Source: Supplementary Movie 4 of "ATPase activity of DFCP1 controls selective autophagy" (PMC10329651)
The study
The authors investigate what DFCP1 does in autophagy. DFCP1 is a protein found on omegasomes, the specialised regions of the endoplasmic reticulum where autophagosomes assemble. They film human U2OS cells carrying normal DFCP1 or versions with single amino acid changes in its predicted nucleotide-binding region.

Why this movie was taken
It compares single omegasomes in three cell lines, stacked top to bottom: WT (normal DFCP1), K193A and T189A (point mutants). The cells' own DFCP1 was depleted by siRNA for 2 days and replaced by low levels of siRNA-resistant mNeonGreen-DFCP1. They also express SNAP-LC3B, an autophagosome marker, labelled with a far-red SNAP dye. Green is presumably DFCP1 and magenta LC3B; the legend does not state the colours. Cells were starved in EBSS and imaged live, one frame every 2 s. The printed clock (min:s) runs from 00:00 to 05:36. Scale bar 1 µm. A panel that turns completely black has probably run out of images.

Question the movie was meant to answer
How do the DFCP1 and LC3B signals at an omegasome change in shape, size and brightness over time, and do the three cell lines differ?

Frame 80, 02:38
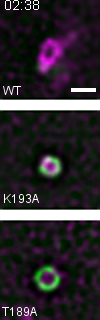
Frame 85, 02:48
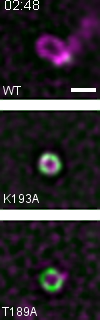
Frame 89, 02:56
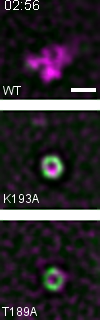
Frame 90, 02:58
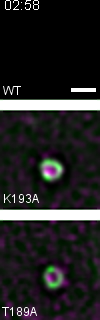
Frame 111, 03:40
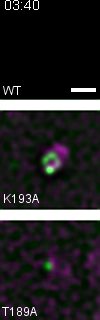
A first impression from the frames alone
In K193A, ring narrowing and DFCP1 loss look separable: the ring collapses to a dense punctum that then stays bright. Seen: K193A's ring becomes two spots (about 03:48), a rod (04:16) and a round punctum (about 04:30). The punctum is still bright at 05:06, although total DFCP1 has fallen to less than a third of its peak (notes). T189A's punctum at 03:30 is already dimmer by 03:40 and almost gone by 04:00. WT's remnant is dim as it shortens. Inference: geometric constriction and release of DFCP1 from membrane may be separate steps, with release lagging in K193A, through slower PI3P turnover, a stable DFCP1 assembly or a persistent ER tether. This would refine the idea of slow constriction. Caution: a WT site in another movie of the study also kept a collapsed spot for about a minute.

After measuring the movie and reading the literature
Bright end-dot is not special to K193A
One K193A mutant site shrinks its DFCP1 ring to a dot that stays visible for about 50 seconds, but dots of similar duration appear at normal and T189A sites, the paper already shows this stage, and clipped brightness prevents a test of whether protein release is a separate step.

Omegasomes are ER rings marked by DFCP1; as the autophagosome leaves, the ring closes and DFCP1 goes. The first reader saw the K193A ring become a dense dot that stayed bright, and proposed that closing and release are separate steps, with release lagging in this mutant.

That proposal could not be tested. It needs unclipped intensities, many K193A sites and a PI3P probe or FRAP. In the K193A dot 22-61 pixels are clipped in most sampled frames, and the peak sits at 230-233 while the total nearly halves. Clipping hides most protein when the structure is most compact, so it can mimic loss during collapse and mask loss afterwards. My two apertures disagree: one gives half-lives of about 70 s before and 55 s after collapse, the other about 140 s and 59 s. I make no claim either way about a separate release step.

What is seen is the sequence: ring, two spots, rod, and a round dot still visible at 05:06. The dot then nearly vanishes, jumps, partly returns and is gone by 332 s, so motion or focus may contribute.

The dot itself is not special to K193A. It appears at 5 of 7 independent sites: 1 of 2 K193A, 2 of 2 T189A, 2 of 3 WT. Its K193A dwell, 48 s, falls within the range of the other fully followed dots, 34-68 s. The WT event shared by movies 1 and 2 carries a bright dot at the tapered end of its p62 body for over half a minute.

One measurement goes the other way. K193A's post-collapse half-life, 55 s, exceeds that of 4 of 5 other sites (12-21 s). It overlaps only the WT event, which gives 61 s (41-101) in movie 1 and 54 s in the shared window of movie 2, but 23 s when followed further. The second K193A site stayed bright without becoming compact, so the lag rests on one site.

The paper already has the stage: text, the Fig. 3b scheme, late dots in S4c and S4g for all three lines, and this site in S4h. The authors' commentary describes constriction to 'one or two ZFYVE1 dots'. I found no separate dot-lifetime plot; their constriction time appears to include it.

My reading, about 70%: ordinary late constriction in a clipped display. A K193A-specific slow release remains possible at 10-15%. Raw, unclipped tracks from many sites, timing closure and dot loss separately, would decide.

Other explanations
1. K193A-specific slow release of collapsed DFCP1 (PI3P turnover, stable assembly or ER tether), about 15%. For: slower half-life than 4 of 5 other sites; bright DFCP1 persists at the second K193A site to about 610 s. Against: measured at 1 of 2 K193A sites; overlaps one WT event; compact dwell time is not unusual. PI3P, FRAP and tether are all untested.

2. The dot is an incompletely closed ring below the resolution limit, so the paper's slow constriction simply continues. Cannot be separated from the best explanation here. For: size still falls from 10.8x9.6 to 8.5x8.1 px after rounding, and the LC3B body stays beside it. Against: no resolved lumen.

3. Purely display or deconvolution artefact, about 5%. For: clipping fully explains the flat brightness. Against: the shape change is real, other dots in the same rendering fade, and the T189A movie 4 dot rises locally (191 to 227) with little clipping.

4. Bleaching, focus or motion. Abrupt loss, partial return and jump at 314-326 s favour motion or focus for the final disappearance. Bleaching was not measured.

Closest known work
Nearest: PMC10329651 (source, opened). Same site and same late dot in all three lines. Left as new: only a separate timing of closure and of loss after closure, which this movie cannot settle.
PMC10761139 (authors' commentary, passages opened): 'the omegasome gradually constricts to form one or two ZFYVE1 dots', delayed in mutants. Same two-spot and dot stage; no dot-release time in the passages read.
PMC9562894 (passages opened): omegasome shrinks and disappears, autophagosome closure follows the fall in diameter; no dot lifetime in the passages read.
PMC8520732 (passages opened): short-lived DFCP1 puncta at aggregates; aggregates move more after DFCP1 loss; no ATPase mutants in the passages read.
PMC11555699 (review, passages opened): repeats the constriction model.
PMC9881219 (DFCP1 NTPase at lipid droplets): abstract only, not opened.

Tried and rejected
First tracker cut off the lower K193A panel and reported no DFCP1 after f128; redone.
Local peak as density readout: rejected for clipping.
Argument that loss runs at one pace through collapse: withdrawn, because the two apertures disagree and clipping biases it.
Collapse cut-offs of 11-15 px: K193A 50-57 s, T189A 11-17 s, WT movie 3 19-21 s, but the WT event 14-30 s in movie 2 and 65-95 s in movie 1.
WT movies 1 and 2 as replicates: rejected; same event, cross-correlation 0.97 at a 6-frame offset. Movie 2 follows it about 22 s further on the shared clock. Within the shared window the two renderings agree (54 and 61 s), so the later drop to 23 s comes mainly from the window, not the contrast.
Shared-window fit for movie 1 failed because tracking lost the dot in the last frame, where it is visible but has jumped; the 61 s fit drops that frame.
Movie 2 K193A and movie 4 WT never passed the compact-dot test.

